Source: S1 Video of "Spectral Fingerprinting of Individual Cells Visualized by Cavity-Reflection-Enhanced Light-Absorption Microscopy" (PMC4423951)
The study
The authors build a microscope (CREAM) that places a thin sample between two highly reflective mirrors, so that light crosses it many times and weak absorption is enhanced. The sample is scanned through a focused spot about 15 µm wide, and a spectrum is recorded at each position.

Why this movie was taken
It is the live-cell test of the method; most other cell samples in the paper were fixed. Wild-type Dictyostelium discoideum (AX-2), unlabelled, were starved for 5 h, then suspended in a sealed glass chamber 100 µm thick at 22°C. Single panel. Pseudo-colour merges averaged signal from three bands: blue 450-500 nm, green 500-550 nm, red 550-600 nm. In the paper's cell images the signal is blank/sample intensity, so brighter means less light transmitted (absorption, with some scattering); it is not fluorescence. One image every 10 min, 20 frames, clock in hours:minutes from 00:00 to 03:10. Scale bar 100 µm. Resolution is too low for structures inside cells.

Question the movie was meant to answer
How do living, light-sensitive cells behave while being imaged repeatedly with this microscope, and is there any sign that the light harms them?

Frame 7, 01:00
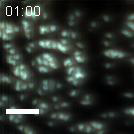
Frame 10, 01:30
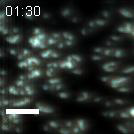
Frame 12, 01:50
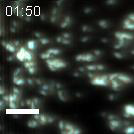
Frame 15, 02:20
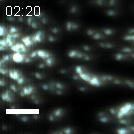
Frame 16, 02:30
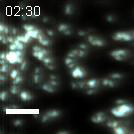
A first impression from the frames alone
The population moves collectively in one direction, starting about an hour after imaging began. Seen: up to 01:00 cells exchange neighbours with little net displacement. Afterwards groups shift toward the left side by roughly 150 µm in 130 min and new cells enter from the right, while one spot stays fixed. Groups advance at different speeds, so rigid stage drift does not explain it. The background does not mention directed migration. Established: starved, confined Dictyostelium can migrate up oxygen gradients, and cAMP relay draws cells to centres. Inference: the delayed onset fits oxygen falling in the sealed 100 µm chamber, but a cAMP centre outside the field, slow liquid flow or a light gradient could also do it.

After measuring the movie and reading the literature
Starving amoebae begin moving left after an hour
In one movie of starving amoebae, the field as a whole drifts very slightly right for the first hour, then moves left at about one micrometre per minute for two hours, for a reason the movie cannot reveal but which resembles known migration towards oxygen or an aggregation centre.

What cannot be tested comes first. There is one movie, one 0.4 mm field, no beads, no oxygen or cAMP reading and no unlit control. The cause of the motion is therefore inference.

The motion itself is there. The best whole-field match is leftward in 13 of 13 intervals after 01:00 and in none of 6 before. Five changes of filter, intensity scale or region give the same counts and the same change point; the right half alone gives 12 of 13 and 1 of 6, with its strongest change later, at 01:30. The distance is 109-164 µm in 130 min, close to 1 µm/min. After 01:00, 180 of 252 well-matched patches go left and 54 right, so this is a majority bias and not every cell.

Two parts of the first description need changing. The first hour is not free of direction: 66 of 112 patches go right and 30 left, a net 15 µm in an hour. The field changes direction. And entry from the right peaks near 01:50 and stops; the field then empties.

Stage drift is unlikely: a small spot stays within about a pixel in the 16 of 20 frames where it could be measured. Flow is not excluded. The spread of local shifts is the same before and after, as a uniform flow would predict, and shift does not depend on local brightness. Against flow, three clumps move unequally over three intervals, which is slim evidence and could reflect uneven attachment.

I still think active crawling towards something outside the field is most likely, about 75%, with oxygen and cAMP equally likely. Cells starved more than 5 h should be ready to aggregate, and files of cells appear late. The chamber was also sealed. By published uptake and my count, oxygen could be used up in minutes; that makes hypoxia plausible but does not explain a one-hour wait. Confined AX2 cells are known to move towards oxygen at 0.67-2.2 µm/min, and starved aggregates to move as small clumps after 30-40 min. A ring in a second study moves at 1.2 µm/min. These are resemblances, not tests.

The source paper reports migration as a sign of little light damage. In the text passages, all four main figures and the supplements opened, it gives no direction or onset. What remains new is one undescribed instance of a known kind of behaviour.

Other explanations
1) cAMP-led aggregation to a centre left of the field (about 35%, included above). For: right developmental time (established), files of cells at about 02:20-02:40 (by eye). Against or neutral: about 1 µm/min net is slow for streaming, but 10-min sampling cannot follow single cells or resolve waves of about 5.6 min (period).
2) Slow flow, leak or convection (about 18%). For: unchanged spread of local shifts; an abrupt sign change is easy for flow; shift does not depend on local brightness (r = 0.01), so clumps are not slower. Against: three clumps move unequally at once, but only 3 clumps and 3 intervals, and uneven adhesion could do it. The fixed mark may be stuck to the glass, so it says nothing about flow.
3) Stage drift or shifted scan (<3%). Against: fixed mark (16 of 20 frames). The blank is a reference region, not an image, so the mark should belong to the sample cell (inference). Note that the motion is along the image x axis, where fixed stripes at the left edge also occur in S5 Fig; excluding that margin leaves the result unchanged.
4) Light avoidance (about 3%): no unlit control; departure is one-sided.
5) Gravity if the chamber stood upright (about 1%): would act from time zero.

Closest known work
PMC8650612 (passages opened), Biondo et al. 2021, nearest. Same: AX2, starvation, confinement, a delay of tens of minutes to 2 h, about 1-2 µm/min, small clumps moving together. Differs: colony geometry and oxygen direction known there. What is left as new here: only an undescribed instance in a 2015 movie, with a switch from slight rightward to leftward motion and unknown cue.
PMC8378850 (passages opened), Cochet-Escartin et al. 2021: confined AX2 colony, limited motion and then a ring at 1.2 +/- 0.3 µm/min. Differs: vegetative cells, ring from a spot.
PMC7213982 (passages opened): travelling bands in non-chemotactic KI mutant; wild type aggregates instead.
PMC6345914 (passages opened): cAMP and cell velocity oscillate at about 5.6 min in early aggregation; supports the aggregation rival.
PMC10307954 and PMC8924511: seen in search only, not opened.

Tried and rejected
Stage drift: rejected by the fixed mark. Choice of filter, log scaling, left-margin stripes: result unchanged. Speeding up after onset: not significant (Spearman -0.38, p = 0.20). Vertical motion: no change (p = 0.43). Elongation as a sign of crawling: 1.49 to 1.62, p = 0.046, confounded by clumping and horizontal blur; trend over time p = 0.09; not used. Shift versus local brightness as a flow test: no relation before (0.07) or after (0.01), so it does not support unequal speeds by clump brightness. Long clump tracks jumped between objects, so only short steps were used. Template tracking of the fixed mark failed in two of three intervals tried, so blue excess was used. Saturation at most 0.16% of pixels. My first wording, 'unbiased churning' before onset, was wrong and is withdrawn.

